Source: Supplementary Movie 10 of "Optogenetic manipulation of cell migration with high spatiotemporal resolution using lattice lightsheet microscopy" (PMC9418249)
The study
The authors add a movable blue Bessel beam to a lattice lightsheet microscope, so that light-sensitive proteins can be activated in part of a living cell while the whole cell is imaged in 3D. The cell line described is U2OS (human osteosarcoma).

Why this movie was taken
It is the long-term test of repeated local stimulation. The cell expresses EGFR fused to CRY2olig, which clusters in blue light, and three copies of the red protein mApple, used for imaging at 560 nm. A 488 nm, 1 nW beam repeated through the volume scan (a "Bessel fan") stimulates a chosen strip. The blue surface is a 3D rendering of the cell; colour is not a signal level. The horizontal bar, orange in the frames, is presumably the stimulated strip (the caption calls it cyan). The file has 18 selected time points, with a clock in hours; its zero point is not stated. Stimulation and imaging were about 1 min apart for most of the run. The sample was recentred every 20-30 min and positions were registered afterwards. No scale bar is shown.

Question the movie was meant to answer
What do the cell's shape and position do over hours of local stimulation?

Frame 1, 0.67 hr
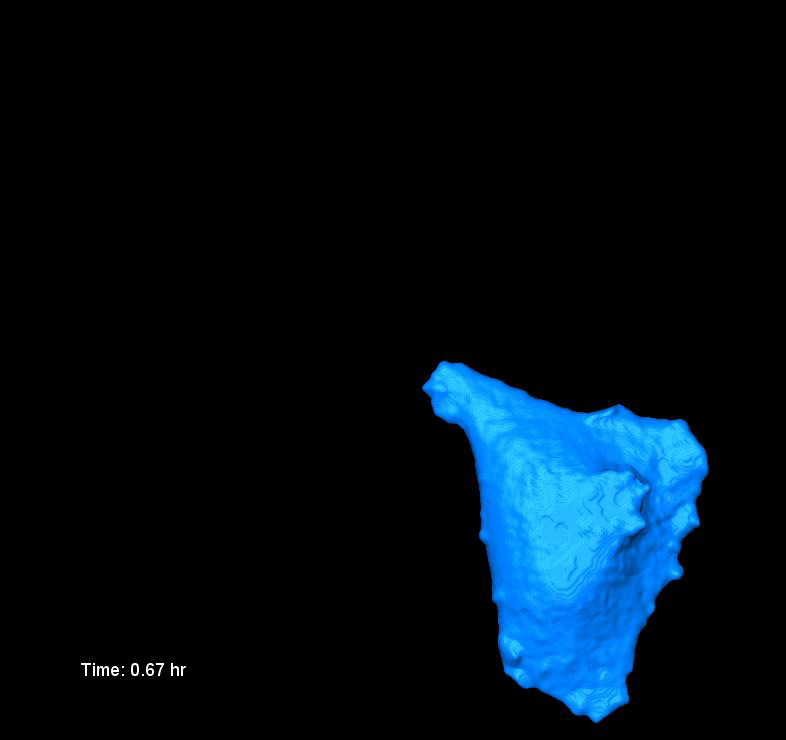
This is a single U2OS cell, an adherent osteosarcoma cell whose shape reflects a balance between actin polymerisation pushing the membrane out, adhesions gripping the substrate, and myosin pulling inward. Normally, EGF pairs EGFR molecules so that their kinase domains phosphorylate each other, and signalling through PI3K, Rac and other pathways can drive protrusion. Here CRY2olig replaces the ligand: blue light should cluster the receptors from their cytoplasmic side. In other work CRY2olig clusters take many minutes to come apart in the dark, so pulses about a minute apart should keep receptors in the strip clustered. The test is whether lopsided EGFR activation can steer a whole cell for hours.

The cell is spread and already asymmetric before any change can be judged. A thick central body, with an overhanging ledge on one side, sends out a tapering arm with a blunt, knobbly tip, while the opposite margin is broad and ragged with small points, perhaps retraction fibres or short protrusions. The smooth, inward-curved edges flanking the arm suggest cortex under tension between anchored corners. One frame cannot show which end leads. No stimulation bar is drawn yet, and the surface reveals shape only, not receptor clustering or signalling.

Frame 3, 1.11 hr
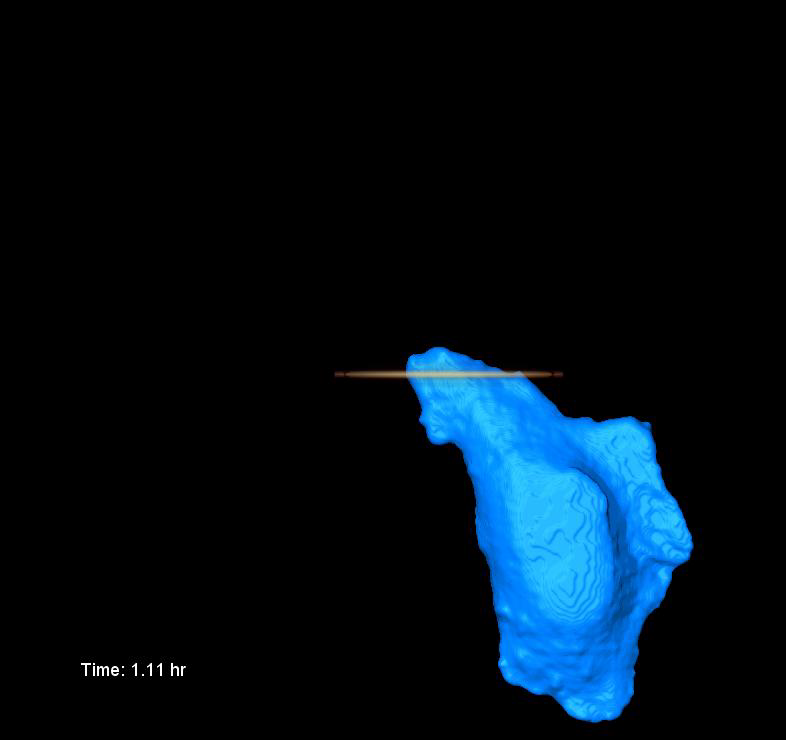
The cell is building up its arm where the blue strip crosses it, while the opposite flank gives ground. The strip is first drawn near the arm's tip at 0.81 hr, when the arm is still narrow. By 1.11 hr the arm is about twice as wide there, its knob has become a broad front with a side lobe, and its tip has moved only slightly beyond the strip. Clustered EGFR may be recruiting PI3K and Rac, driving branched actin that spreads the membrane; minutes to tens of minutes is a plausible time for this.

Over the same interval the far margin pulls in, especially at the corner nearest the arm, and the ragged ledge over the body withdraws to a smooth, rounded edge. Myosin contraction and competition for actin or membrane could explain this. The tail end stays put, probably still adherent, so the cell is reshaping rather than travelling.

The arm existed before the strip was drawn, but other recordings of this same cell argue against steady spontaneous growth. The arm's area held steady for the six minutes before minute-spaced stimulation, including about four when light was marked across the arm's base. After the mark moved toward the tip, the EGFR-mApple signal in the arm began rising within minutes, roughly doubled relative to the central body within about 20 minutes, and the arm spread with it. That fits receptors gathering where they are clustered, although arm thickening or light effects on mApple could contribute, and no unlit cell is shown.

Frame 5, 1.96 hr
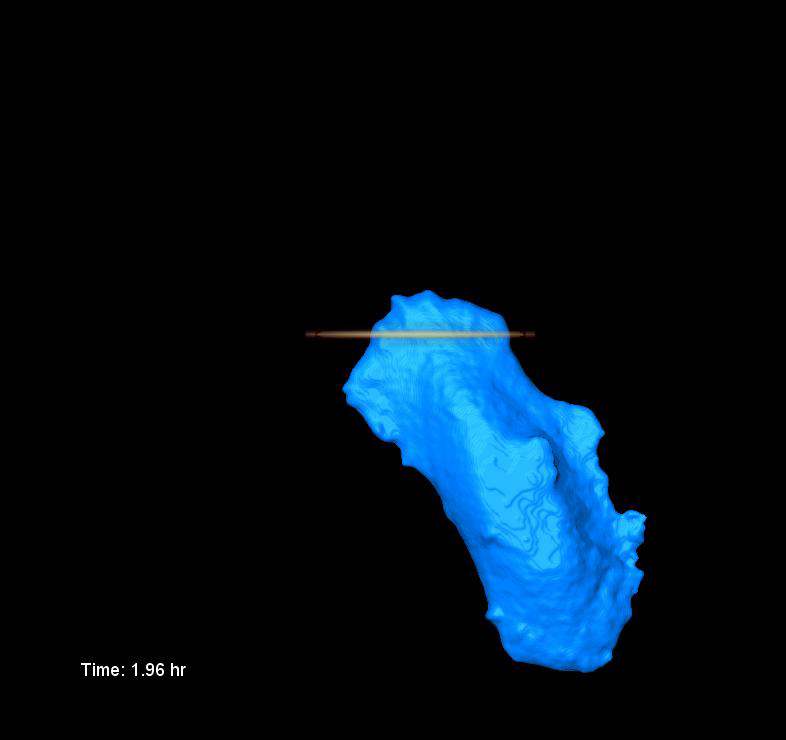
The cell has gone from reshaping to travelling, with front and rear moving in turn. By 1.50 hr the strip has been moved forward and the arm pushes a narrow peak through it while the tail barely shifts, so the cell lengthens. By 1.96 hr, with the strip drawn in the same place, that peak has spread into a broad, scalloped front with a new corner toward the open side. The tail now draws up and the thick central body, probably housing the nucleus, moves forward, shortening the cell again.

This sequence fits mesenchymal crawling: actin-driven protrusion, probably new adhesions gripping ahead, then myosin pulling the body forward as rear adhesions release. The far flank keeps drawing in, leaving ragged projections that may be lingering attachments.

Broadening around the strip supports EGFR-driven protrusion, though the light may not have been still: another recording of this cell marks an extra forward step about 50 minutes into stimulation, which falls between these two times. The strip was also advanced along the direction the arm already pointed, so light may be reinforcing an existing polarity rather than setting it.

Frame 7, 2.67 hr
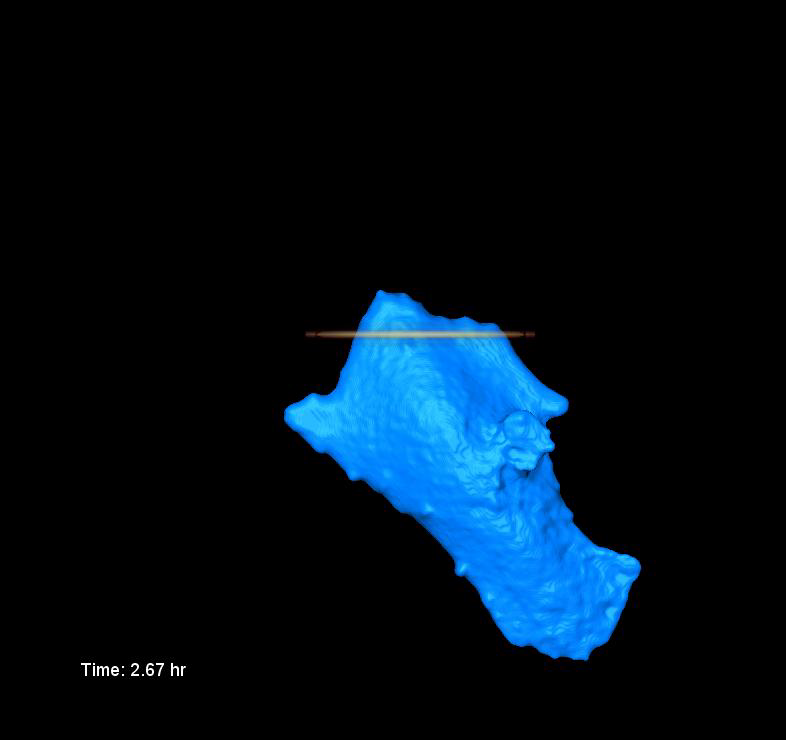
The cell has stopped advancing and is spreading sideways, though the strip stays in place. Its foremost edge holds just beyond the strip while one shoulder slips back, turning the broad front into an off-centre peak. The strongest growth is well behind the strip: the side corner first swells into a rounded lobe, then extends into a blunt point. Activated receptors or downstream signals may spread beyond the light, or this lobe may be an intrinsic protrusion competing for actin and membrane.

The opposite flank keeps retracting, leaving separate projections beside a smoother, inward-curved waist, as expected if contractile cortex pulls between lingering adhesions. The tail shortens only slightly, so weak release at the rear could limit travel. Over the body, the broad plateau gives way to a knobbly mound near the retracting flank, perhaps blebs or folded membrane displaced by contraction.

Local stimulation therefore has not ensured steady advance here; the response could be adapting, or adhesion may be limiting it.

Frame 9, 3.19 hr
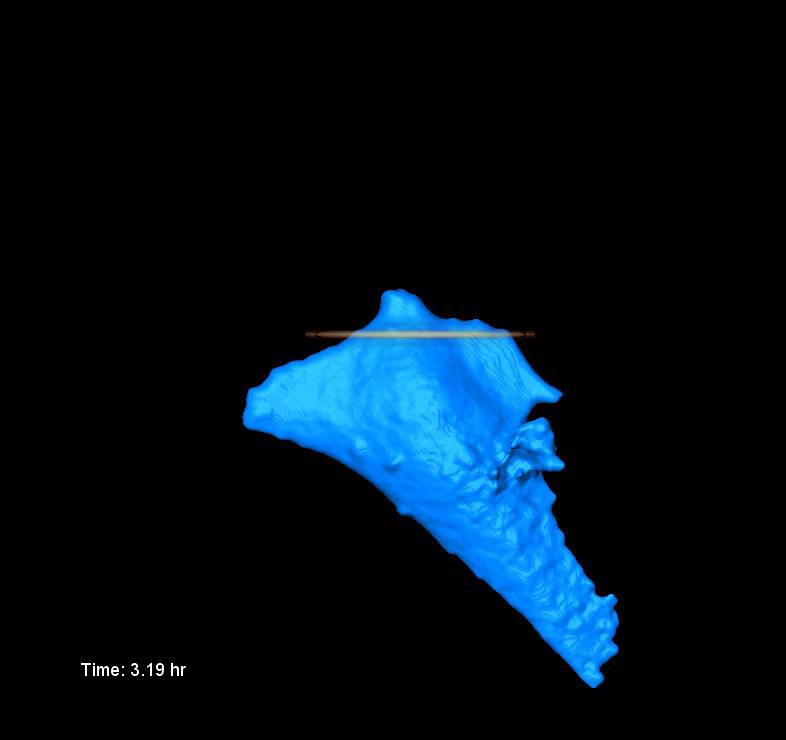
The cell is letting go of its wide rear footing and building a second front to the side. By 2.85 hr the tail's outer corner appears pulled in, leaving a thin thread that is probably a retraction fibre still attached to the substrate. By 3.19 hr the tail is a narrow spike, as expected if contraction draws in the sides while one end stays anchored. Its tip has not followed. The tip even appears to reach slightly farther back, but the tail carries little EGFR-mApple signal in the raw recording of this cell, so thin membrane there may drop out of the surface and return. Its rough texture may likewise be partly weak signal rather than slack membrane. The narrowing itself is clear in that recording, so release is mainly sideways.

Meanwhile the side lobe lengthens, then broadens as the notch between it and the stimulated front fills in, probably by lamellar spreading. Cytoplasm and membrane freed from the tail may supply this growth. At the strip the cell holds its width and reach, and the part beyond it narrows to a knob.

The strongest protrusion therefore remains outside the strip. Signal spread from activated EGFR could explain this, but so could intrinsic polarity; shape alone cannot separate them.

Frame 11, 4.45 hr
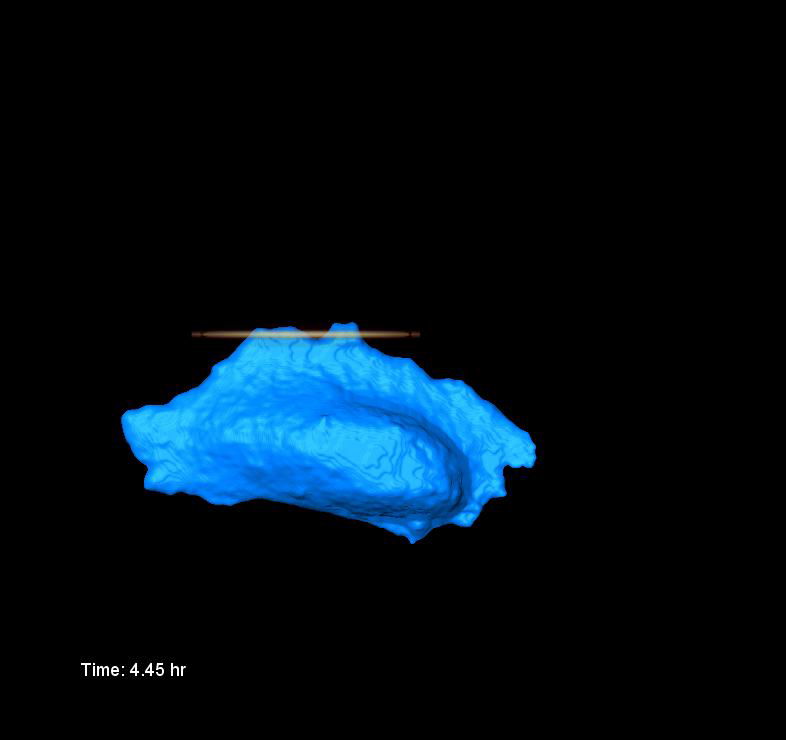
The cell has released its tail and changed its body plan, from a long spindle pointing at the strip to a compact crescent lying broadside to it. By 3.62 hr the tail has drawn up into a short, blunt stump, so the anchor suspected earlier has given way. By 4.45 hr the tail is gone, leaving a nearly straight rear margin. Myosin contraction and adhesion turnover probably drove this. The body is now a smooth, steep-sided mound, presumably nucleus and crowded cytoplasm. A thin lamella skirts it on the strip side and around the far flank, where the knobbly mound has disappeared, perhaps absorbed by respreading.

The side lobe keeps extending, while the foremost edge slips back until it barely passes the strip. The cell's bulk therefore moves toward the light mainly by rear retraction, and sideways with the lobe. The strip is drawn farther sideways only after 3.62 hr, once the lobe was well advanced, so that turn was not initiated by moving the light. The sideways redrawing probably follows recentring of the sample, since a raw recording of this cell shows the field jump just before the shape seen at 4.45 hr; it need not mean the light was aimed anew.

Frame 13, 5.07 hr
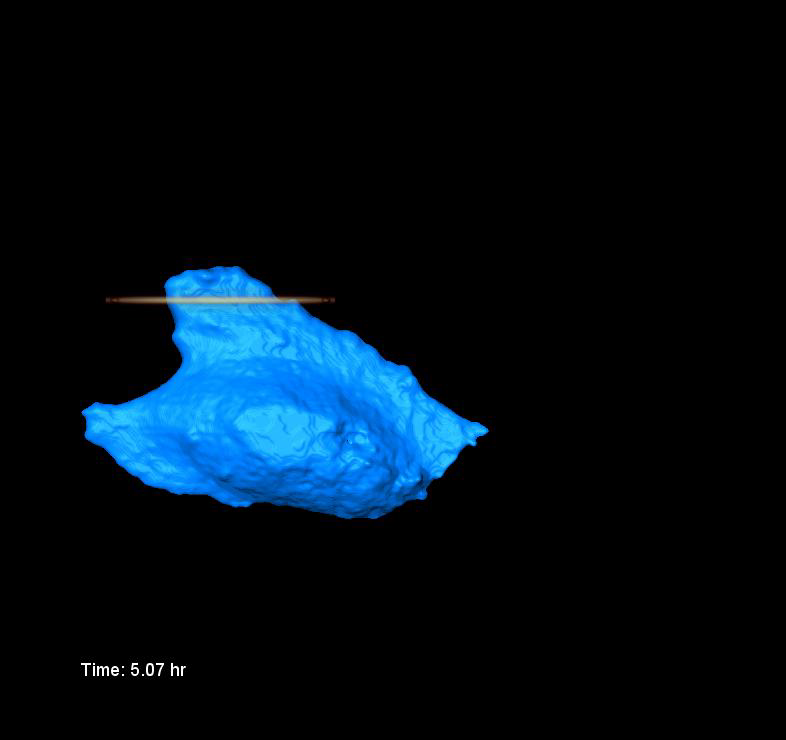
The cell now builds its strongest protrusion at the strip, reversing the earlier pattern in which the side lobe dominated. With the light drawn in one place, the two small peaks of 4.45 hr become, by 4.71 hr, one broad, scalloped lamella that crosses and passes the strip. Growth along the strip while the side lobe barely advances supports clustered EGFR directing actin-driven spreading. The lamella is nearly as wide as the drawn bar, but that match is weak evidence: the beam was repeated through the volume scan, and another recording of this cell marks the light across the whole field, so the bar's ends may not bound it.

The strip is then moved forward, and drawn nearer the lobe side. By 5.07 hr the front has advanced that way as a narrower arm, while the shoulder left behind the strip has collapsed into a long slanting edge. Falling receptor activity behind the light could explain this if CRY2olig clusters have begun to disperse, but so could competition for actin or membrane.

The far flank draws in to a point, the body's summit shifts toward the lobe, and its steep end softens and becomes knobbly, probably through contraction. The lobe persists but tapers, and a smooth, deep bay suggests tension between the two protrusions.

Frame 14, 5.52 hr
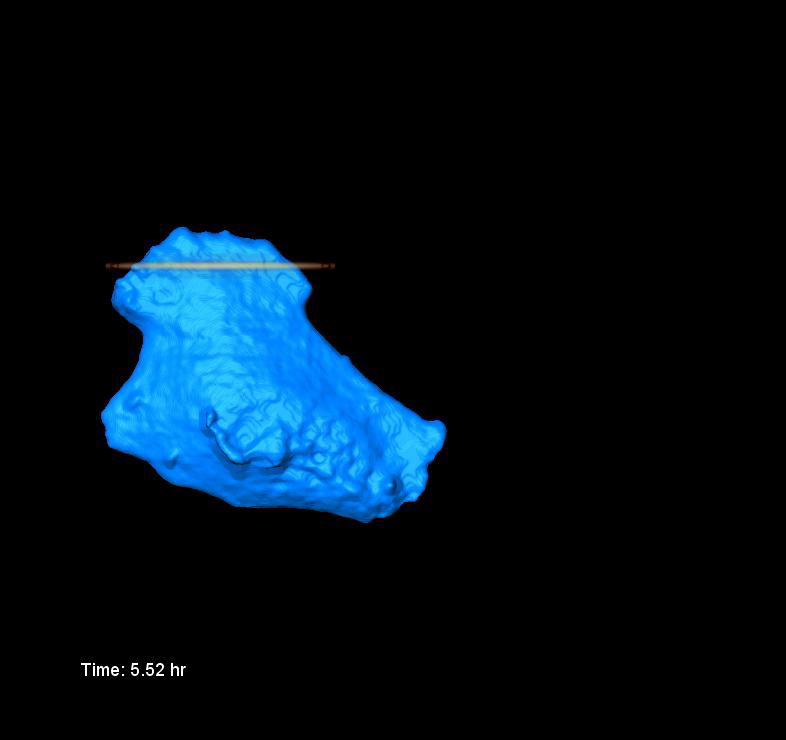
The cell has committed to the stimulated front, which spreads into a broad fan while both competing ends give ground. As the strip steps straight forward, the leading margin advances by a similar distance, and the narrow arm of 5.07 hr widens on both sides into a scalloped lamella along the strip. This repeats the broadening at 4.71 hr and strengthens the case that clustered EGFR promotes actin-driven spreading. A raw recording of this cell adds to it: in the matching shapes, the front's EGFR-mApple signal is about one and a half times the cell average, while the far flank's is less than half. The fan is widest just behind the strip, however, where the light had been, perhaps because receptor clusters or downstream signalling persist.

The side lobe shortens and blunts, its bay grows shallower, and the far flank's point pulls in. Actin and membrane may be diverted to the front, with myosin helping to withdraw these ends. The rear margin barely moves, so the cell is stretching toward the light again. The mound, already knobbly at one end, loses its steep rear wall and gains a curled lip and more knobs, possibly dorsal ruffles or slack membrane folding as the body flattens.

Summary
An adherent U2OS cell crawls by coupling actin-driven protrusion, adhesion and myosin contraction. Blue light should cluster EGFR-CRY2olig locally, probably activating PI3K and Rac and favouring protrusion there. The cell began as a tapered shape with a narrow arm (0.67 hr). After the strip appeared at the arm (0.81 hr), the arm broadened (1.11 hr), then advanced and spread around the moved strip as the tail drew up (1.50–1.96 hr). Advance then stalled: a side lobe outgrew the stimulated front, and the tail narrowed to a spike (2.67–3.19 hr). The tail shortened by 3.62 hr and was gone by 4.45 hr, leaving a compact crescent. A broad lamella then formed at the strip (4.71 hr), followed it as it moved forward (5.07 hr), and became a fan while the side lobe and far flank gave ground (5.52 hr). In the last frames (5.87–7.18 hr) the strip kept stepping forward, the front kept passing just beyond it, and the rear followed. This surface shows shape only. Raw recordings of the same cell show the EGFR-mApple signal gathering in the stimulated arm within about 20 minutes; downstream signalling, actin and adhesions were not shown and are inferred.

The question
Partly answered. Over about six and a half hours the cell changed from a tapered shape to a spindle, a crescent, a fan and finally a tapered front, and its body moved about one starting cell length, toward the stimulated side and sideways toward the lobe. Comparing 0.67, 1.96, 4.45, 5.52 and 7.18 hr shows this clearly. Growth at the strip (1.11, 1.96, 4.71, 5.52 hr), the steady arm in the six minutes before minute-spaced stimulation, and a front that followed the advancing strip to the end support light guidance. The stall and side lobe (2.67–4.45 hr) show that guidance is incomplete. The bar's ends and sideways shifts are weak evidence, since the light may cross the whole scanned field and the sample was recentred. Causation remains open: this is one cell, already polarised, with only a short baseline and no light-insensitive control, and the strip may have been placed to suit the cell's progress.

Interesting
1. The side lobe grew outside the strip (2.67–4.45 hr). It could reflect spreading receptor signals or an intrinsic competing front. In the raw recording the lobe holds more receptor signal than the far flank but less than the stimulated front, while the brightest pool has moved back from the front toward the nucleus, perhaps by endocytosis. The growth is clear; its cause is uncertain. Imaging a Rac or PI3K reporter alongside clusters, with a kinase-dead EGFR control, would separate these.

2. The stimulated front slipped back while the tail collapsed (3.19–4.45 hr), and strong frontal spreading followed (4.71 hr). Tail release may lower tension or free membrane and actin for the front. The order is clear; causation is a guess. Cutting the tail by laser, or inhibiting myosin, while imaging paxillin and membrane tension would test it.

3. Wrinkles and knobs covered the narrowing tail (3.19 hr), were scarce on the compact mound (4.45 hr), and returned on the body (5.07–5.52 hr). They could be folded membrane reserves, blebs or ruffles. Confidence is low because the tail's signal is faint and surface rendering can alter texture. Separate membrane and actin markers would identify them.

